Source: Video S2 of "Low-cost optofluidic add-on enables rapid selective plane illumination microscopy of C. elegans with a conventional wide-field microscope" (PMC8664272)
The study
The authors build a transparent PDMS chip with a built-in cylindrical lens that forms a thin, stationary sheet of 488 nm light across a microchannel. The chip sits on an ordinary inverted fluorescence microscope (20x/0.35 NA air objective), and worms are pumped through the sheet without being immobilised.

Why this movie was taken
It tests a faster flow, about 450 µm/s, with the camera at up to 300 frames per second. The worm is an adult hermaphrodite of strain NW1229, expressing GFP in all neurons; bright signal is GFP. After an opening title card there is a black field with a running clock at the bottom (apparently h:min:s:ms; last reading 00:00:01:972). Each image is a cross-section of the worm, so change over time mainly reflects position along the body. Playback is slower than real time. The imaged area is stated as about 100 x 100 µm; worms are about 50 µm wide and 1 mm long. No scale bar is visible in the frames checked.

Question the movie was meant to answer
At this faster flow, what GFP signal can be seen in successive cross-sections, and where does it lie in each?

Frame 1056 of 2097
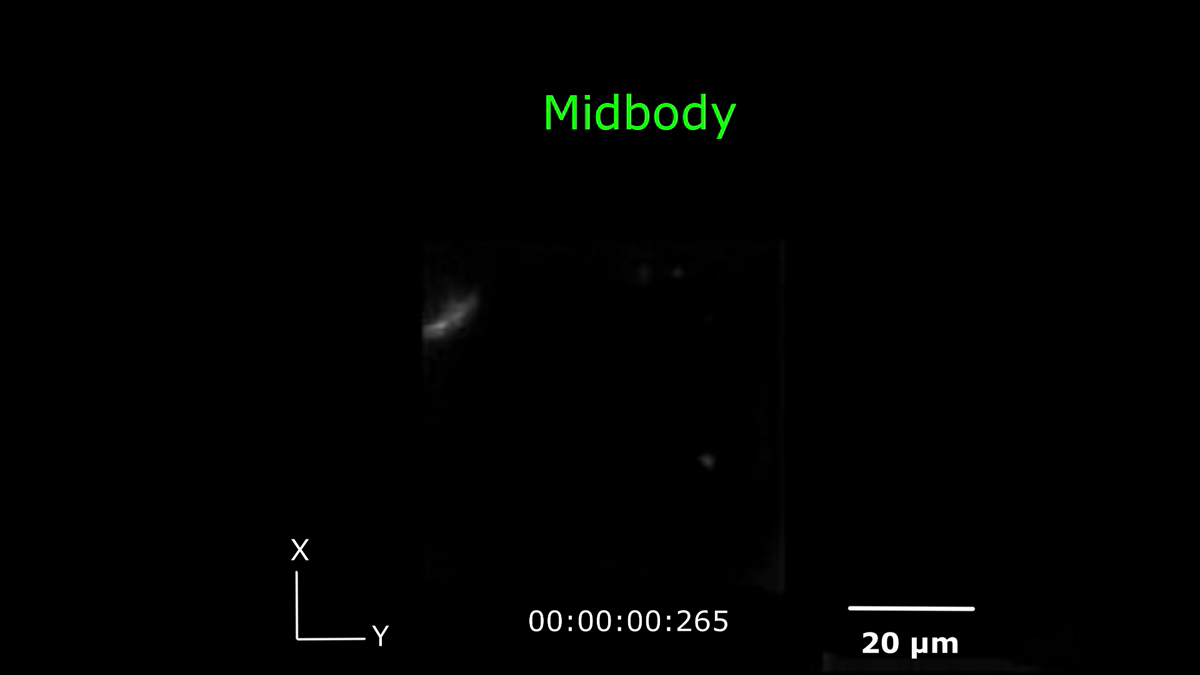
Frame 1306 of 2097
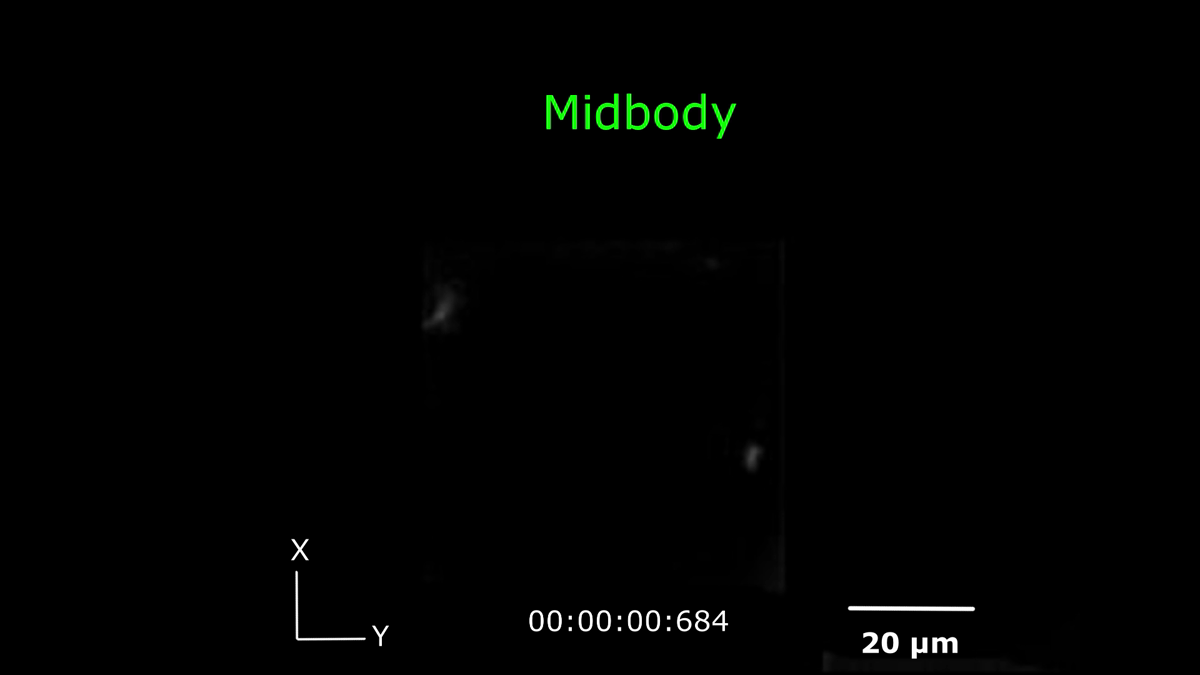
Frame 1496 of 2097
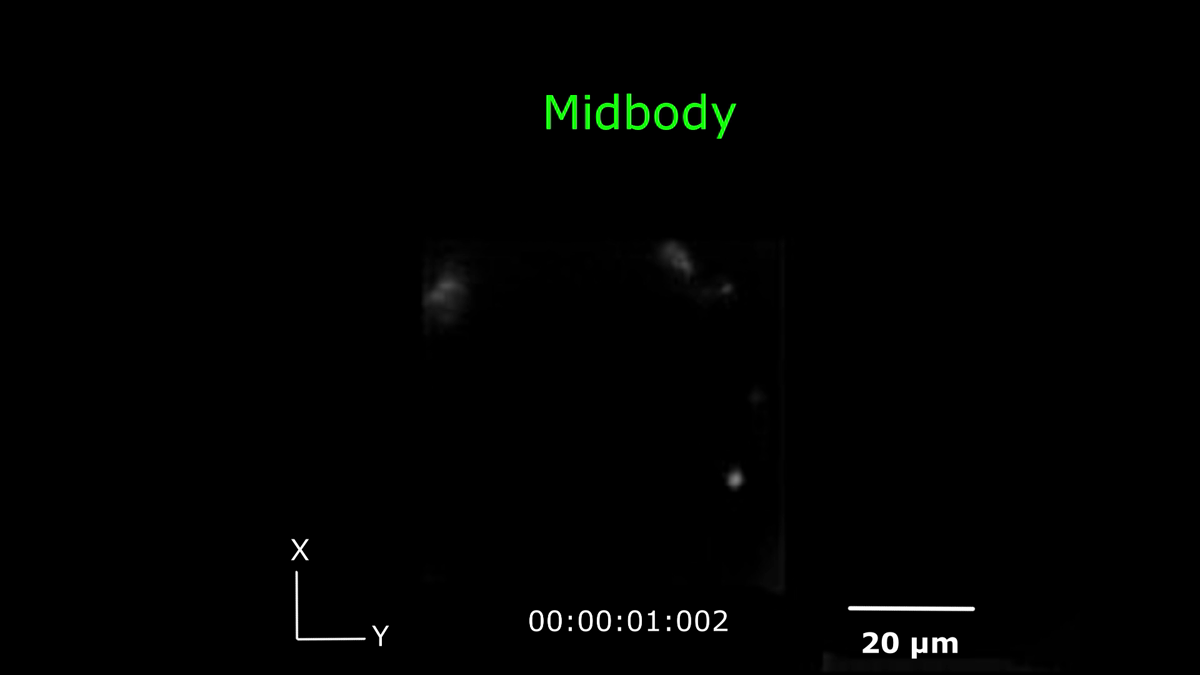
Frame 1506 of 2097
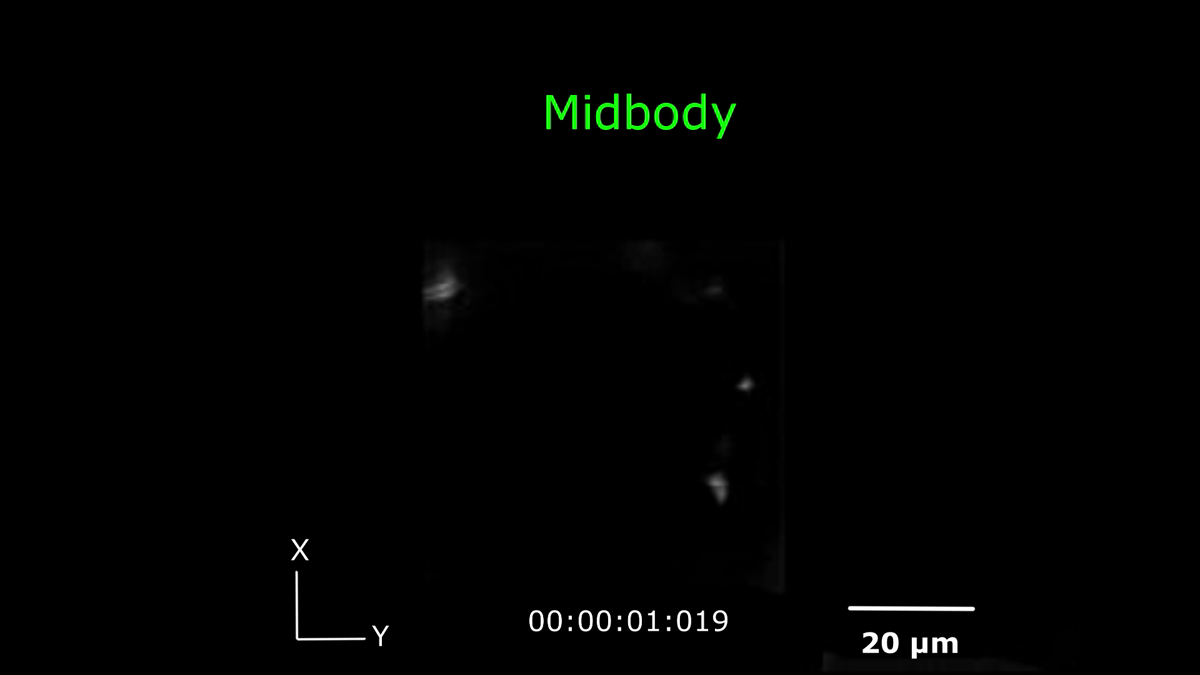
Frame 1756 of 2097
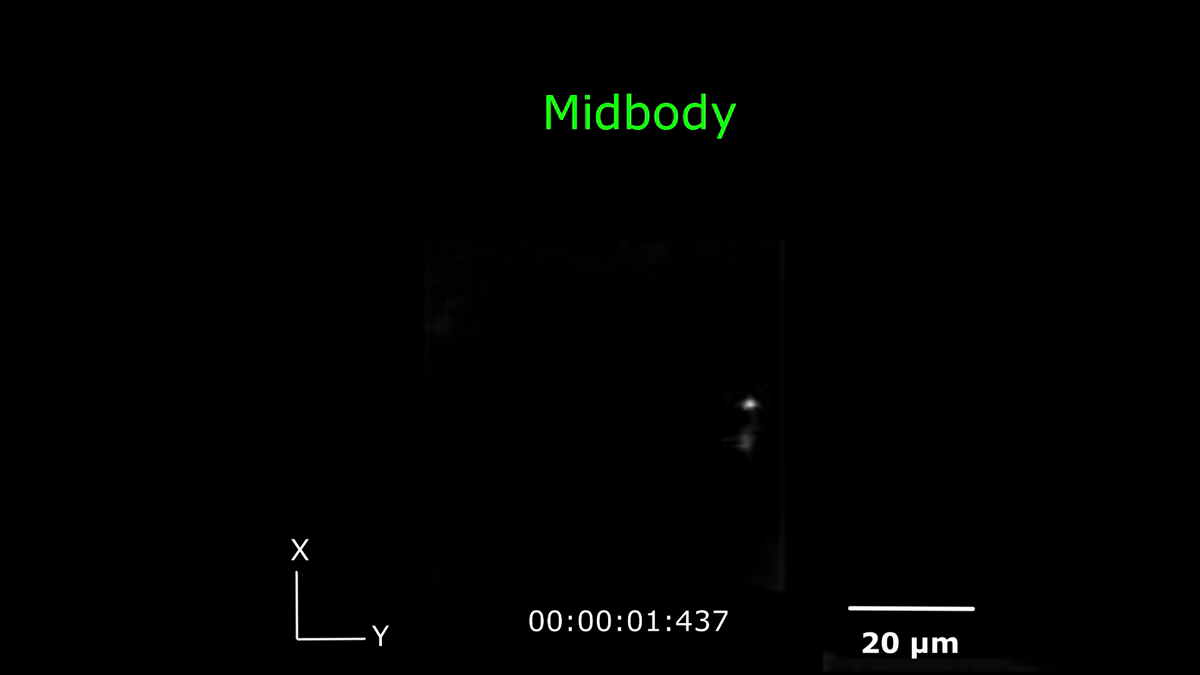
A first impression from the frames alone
Two neighbouring tracts part and rejoin within about 20 µm of body. Seen, as recorded in the notes: the gap along the body wall widens from about 16 to 26 µm between 1,019 and 1,044 ms, then narrows to about 13 µm by 1,069 ms. The second dot has nearly vanished by 1,094 ms. Roll of a rigid body cannot change the spacing of two neighbours this way. Established knowledge: the vulva opens ventrally near mid-body and local neurons and processes run around it. Inference: the tracts may skirt the vulva, which would give an independent ventral landmark in a movie with no body outline. Different cells being cut in successive sections could imitate the detour.

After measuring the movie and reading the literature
Worm's belly nerve cord splits around vulva
About halfway along the worm, the two bundles of the belly nerve cord swing apart by about 26 micrometres and come back together, as expected where nerves pass either side of the vulva (inferred: the vulva itself is not visible).

In a hermaphrodite worm the ventral nerve cord runs along the belly and meets the vulva about halfway. The tests that would prove the vulva's role (a vulval marker, a body outline, a vulvaless worm) cannot be run on these movies. What is seen is a split in the cord; the cause is inferred.

The movie runs tail to head. I removed repeated frames and traced the spots on the ventral side. Outside the window, 0 of 156 midbody sections have spots more than 9.2 µm apart. Inside it, 12 of 12 consecutive sections exceed 10 µm: 11 µm at 985 ms, 16 at 1,019, 26 at 1,044, 18 at 1,060 and 11 at 1,077. The spots move in opposite directions. The first reader's numbers hold, but the opening spans about 41 µm of body at the stated speed, and only its widest part is about 20 µm.

Three measurements limit this. The upper spot jumps 6.4 µm in one section as the gap closes, although the lower spot never moves more than 2.1 µm per section. The dorsal spot also shifts, by about 3 µm, which is far too little to explain a 21 µm change. And in S1 the second profile appears abruptly.

The vulva reading fits well. The opening lies at about 51% of the signal span. A lateral bright profile lies just behind it, where HSN cell bodies sit; the HSN axon is known to leave the cord, pass beside the vulva and rejoin in front (PMC8595726). Bright profiles on both sides fit VC4 and VC5, which flank the vulva (PMC5142809). The cell names are inferences.

A mid-body split of the same size is present in 2 of 2 NW1229 recordings; the second is S1, at 25-27 µm and roughly 48% of the way along after dropping frozen frames. Large gaps in single sections also occur in 3 of 101 other S1 sections, from isolated spots. The authors freeze S1 there and label 'Midbody neurons'. Fig. 5e shows an unlabelled diamond in the cord, perhaps from the same worm as S1. S3 shows only the head.

The main rival is that successive sections cut different cells. Local cell bodies probably contribute, most of all in S1, but the lower spot's steady path and the repeat make this unlikely as the whole story.

The source text searched does not mention the vulva, though its figure and movie show the feature. HSN, VC and PVP processes there are well described. The observation is real and is most likely ordinary anatomy; all that is left as new is an in-flow measurement that may serve as a landmark.

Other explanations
- Different cells cut in successive sections, as the whole story (about 8%). For: soma-like blobs at 1501 and 1541; the upper spot's 6.4 µm jump; S1's lower double profile appears abruptly. Against: the lower spot moves at most 2.1 µm per section, and the upper at most 2.8 µm apart from the one jump; the split recurs at mid-body in S1. A mixture of tracts and vulval cells fits the vulva reading.
- Ordinary fascicles either side of the hypodermal ridge (about 2%). They explain the doublets up to 9.2 µm elsewhere, not 26 µm.
- Roll, bend, flow jerk or field shift (about 1%). The dorsal spot does shift about 3 µm in the same window, but a common shift cannot change the spacing by 21 µm with the spots moving in opposite directions.
- Scale, duplicate-frame or compression artefact (<1%). Duplicates removed. The bar gives about 53 µm dorsal to ventral (my arithmetic), compatible with the 50 × 65 µm channel.

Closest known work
Nearest: PMC8595726 (opened). HSN cell bodies lie slightly posterior to the vulva; the axon leaves the cord, reaches the lateral position of the vulva and rejoins the cord anteriorly. Same: place, detour, posterior cell body. Differs: a single labelled neuron, not cross-sections of the whole cord.
- PMC5142809 (opened): VC4 and VC5 most closely flank the vulva; HSN and VC synapse on vulval muscle. No tract spacing in the passages read.
- PMC12678580 (opened): PVP axons branch near the vulva, citing White 1986 electron microscopy. One neuron class.
- PMC12314657 (opened): left and right ventral tracts and crossovers; no vulval gap in the passages read.
- PMC12381658, PMC2916846 and PMC13345242 (opened): no gap measurement in the passages searched.
- Splitting of the whole cord around the vulva is, from memory, classical anatomy (White et al.). That source was not opened, so it is a lead only.
Left as new: only the in-flow measurement of gap (26 µm) and length (about 41 µm).

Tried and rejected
- Duplicated frames: found and removed.
- My first statement that the dorsal spot stays still was too strong: its centroid moves about 3 µm in the window. Roll or shift is still rejected on size and on the opposite motion of the two spots.
- Ordinary fascicle spacing: maximum 9.2 µm in 156 sections outside the window.
- Field taken as 100 µm: gives a worm too big for the channel.
- First peak detector picked up clock text; replaced by a cropped one.
- In S1 outside the split, 3 of 101 sections (2402, 2409, 2857) show a gap >10 µm, from brief isolated extra spots. So a large gap in one section is not specific to the split; the S1 match rests on size, place and consecutive sections.
- S3: head only.

